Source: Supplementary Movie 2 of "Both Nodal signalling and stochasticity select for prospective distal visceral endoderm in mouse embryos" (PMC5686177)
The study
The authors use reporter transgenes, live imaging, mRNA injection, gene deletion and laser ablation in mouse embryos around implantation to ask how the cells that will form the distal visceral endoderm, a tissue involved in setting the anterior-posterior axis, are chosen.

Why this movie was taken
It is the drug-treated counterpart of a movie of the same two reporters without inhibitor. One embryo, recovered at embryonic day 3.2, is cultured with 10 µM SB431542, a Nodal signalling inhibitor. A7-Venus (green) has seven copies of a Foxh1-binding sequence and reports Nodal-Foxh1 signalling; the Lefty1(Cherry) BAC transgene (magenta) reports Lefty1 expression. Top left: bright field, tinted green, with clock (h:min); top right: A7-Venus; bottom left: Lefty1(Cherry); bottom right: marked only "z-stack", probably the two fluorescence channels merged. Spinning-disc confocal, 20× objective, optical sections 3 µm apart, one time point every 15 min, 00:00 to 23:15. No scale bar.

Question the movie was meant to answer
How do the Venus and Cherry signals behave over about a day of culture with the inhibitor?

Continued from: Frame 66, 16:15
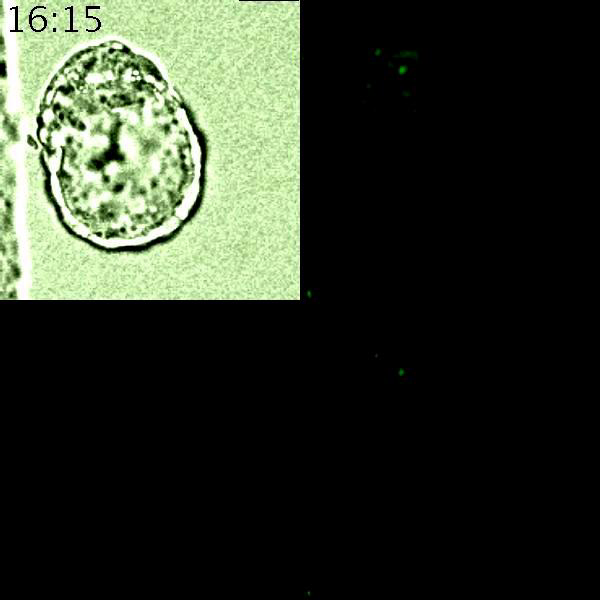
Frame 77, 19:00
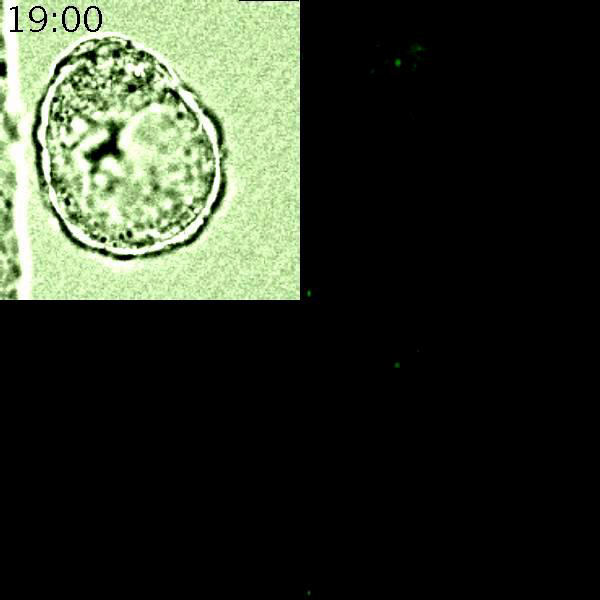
The trophectoderm reseals and refills the collapsed blastocyst, so the rupture or leak was reversible and the epithelium can still pump under the inhibitor. The notched flank wall is closed by 16:30, the small body outside it is no longer seen, and the folds smooth over the next half hour or so, as expected when slack epithelium is drawn taut again. The embryo widens by about 12–15% in all, while its length hardly changes until 17:30 and then grows by about 6%. It remains clearly smaller than before collapse. Later the clear area beneath the inner cell mass gains a smooth, curved border, probably refilling cavity, though face-on trophectoderm cells could look similar.

Total A7-Venus rises by roughly 40% to 16:45, when the cells are most compacted, then falls to less than half that by 19:00. The spot on the cap's other side is clear at 16:45 but lost by 17:30, so its gain after collapse was not sustained activation. The leading cell dims markedly at 18:30, is back to full brightness at 18:45 and dims again by 19:00; so fast a swing points to depth or noise rather than reporter turnover. A diffuse patch beside it weakens but persists, and there is still no spread. Lefty1(Cherry) remains undetectable, so recovery of the embryo is not accompanied by visible Lefty1 reporter expression.

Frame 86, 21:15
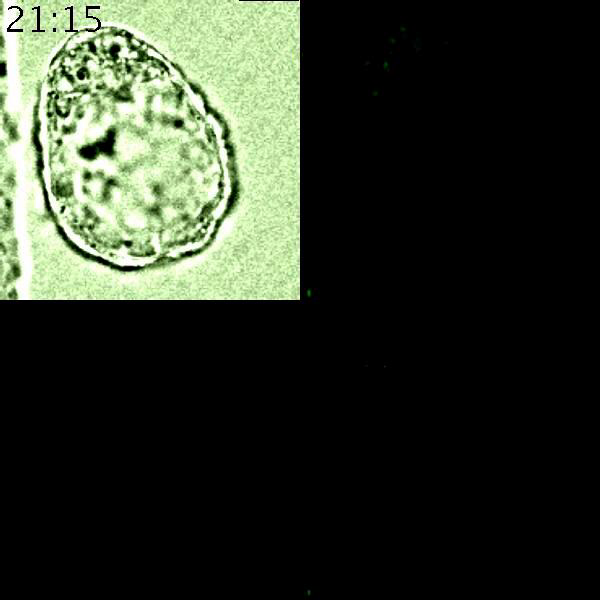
The trophectoderm keeps refilling the blastocyst under the inhibitor: since 19:00 the embryo gains roughly 8% in length and 5–6% in width, though it probably remains below its pre-collapse size. The inner cell mass end narrows while the cavity end broadens, and a clear band beneath the cap is most distinct at 20:00–20:30, as expected if cavity fluid presses against it. A bright cleft appears in the wall at the opposite pole from about 20:30, probably a boundary between stretched trophectoderm cells; no collapse accompanies it.

The leading A7-Venus cell loses its dominance, weakening steadily from 19:30 and becoming barely visible at 21:00, and by 21:15 only scattered faint specks remain in the cap. This gradual, hours-long loss differs from the earlier flicker. Falling residual Foxh1-dependent transcription with Venus turnover could explain it, as could bleaching, cell death or a depth change.

Two brief Lefty1(Cherry) specks appear in the cap: a very faint one at 19:45, and a clearer one at 20:45, visible in the separate Cherry view as well as the merge and lying on a weak Venus site that had been present for an hour. It is a single small dot and is gone by 21:00, too brief for accumulated reporter protein, so sustained Lefty1 activation remains unsupported.

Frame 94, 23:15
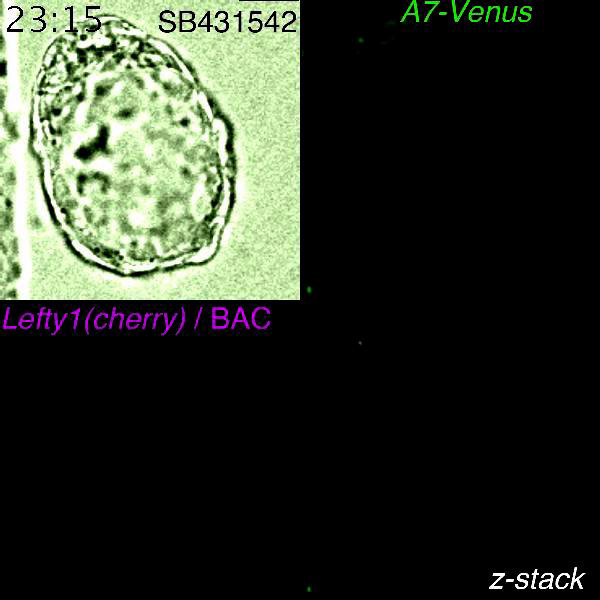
The trophectoderm keeps pumping under the inhibitor. The blastocyst lengthens by about 5–6% while its width hardly changes, and from about 22:00 the cavity shows a smooth curved border beneath the inner cell mass, which thins into a crescent reaching down one flank. Refilling fluid probably presses the cells against the wall, though a slight tilt could contribute.

A7-Venus does not recover as the embryo expands. Faint specks persist, a small pair is clearer at 23:00, and one dot remains at 23:15. A brighter dot lies in the neighbouring structure, so signal this weak cannot be securely attributed to Foxh1-dependent transcription. That dot has strengthened over the day while the embryo's own signal faded in the last hours, so a general loss of detection is unlikely to explain the fade, although bleaching or depth changes in these particular cells could. The embryo's last dot looks paler in the merged view, but the Lefty1(Cherry) view is blank there.

Over the day, then, a living, re-expanding embryo shows only weak, scattered Venus and no sustained Cherry. This fits both reporters needing Nodal-type receptor activity. In the untreated companion movie one cell becomes strongly Venus-positive by 08:15 and Cherry-positive by 08:30–09:00, which nothing here matches; but one embryo each way does not settle it.

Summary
Nodal-type signals activate receptor kinases that phosphorylate Smad2/3, which with Smad4 and Foxh1 switch on targets including Lefty1, a secreted Nodal antagonist. SB431542 blocks the kinases. The trophectoderm wall meanwhile probably pumps fluid into the cavity, stretching the embryo.

In this blastocyst, A7-Venus begins as faint patches in the inner cell mass that nearly vanish by 01:00–01:30 and return by 02:45. The total then climbs to more than three times its starting level at 08:15, spread over about six sites with one compact spot in the lead, and drops by nearly half around 12:00 as the embryo turns. A flank cell leads around 11:00–13:00, and its neighbour from 14:30 until it fades from about 19:30. Only specks remain by 23:15. Lefty1(Cherry) shows only isolated, transient dots.

The embryo inflates, deflates partly at 11:15, recovers, then collapses at 16:15, losing about a quarter of its length and width. It refills until the end, so its trophectoderm still works under the inhibitor. The inner cell mass ends as a thin crescent.

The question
Under the inhibitor, A7-Venus stays weak and confined to scattered small sites. It is not simply absent: it rises from about 04:45 to 08:15, persists in changing single spots (11:15, 16:00), gains briefly after the collapse (16:45), and is nearly gone by 23:15. Lefty1(Cherry) never gives sustained signal; dots coinciding with Venus at 11:15 and 20:45 are each gone 15 minutes later, and those at 01:30 and 13:15 lie outside the embryo.

The untreated companion movie (9 h) shows what is missing: one elongated cell at the embryo's edge brightens strongly in Venus by 08:15, gains Cherry by 08:30, and both intensify to 09:00. No cell does this here in 23 h, which supports both reporters needing receptor activity. The comparison is one embryo each. Their displays also differ: here the background is cut to black, so weak Cherry would be hidden. Embryo stage, collapse, bleaching and depth could also matter.

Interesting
First, a few sites hold Venus for hours without lasting Cherry. The block may leak unevenly, or A7 may respond at lower signalling than Lefty1. But the compact spots span only about 4% of the embryo's width, whereas the responding untreated cell spans over a tenth, so some may be autofluorescent granules or dying cells. I am moderately sure of the pattern, unsure of its cause. A dose series, phospho-Smad2 staining, a death marker and transgene-free embryos would separate these.

Second, the blastocyst collapses within 15 minutes and refills over hours. The flank opposite the bump shows clear gaps in its wall from 15:30 to 16:00 and is notched, with a small body outside, at 16:15; the notch is closed by 16:30. I am confident of the collapse and moderately of this as the leak site. Fluorescent dextran with a junction reporter would test it; more treated and untreated embryos would show whether the inhibitor affects frequency or whether collapse alters signalling.

Third, a dark, branched body appears over the cavity at 05:30, grows, and lasts to 23:15. It does not shrink when the wall contracts at 16:15, which argues against a simple gap between cells; debris, a dying cell or a surface fold remain possible. A broadly similar dark mark forms in an untreated embryo of the same study (Supplementary Movie 4), so it need not be a drug effect. I am unsure of its identity; membrane, ZO-1 and death-marker imaging would resolve it.

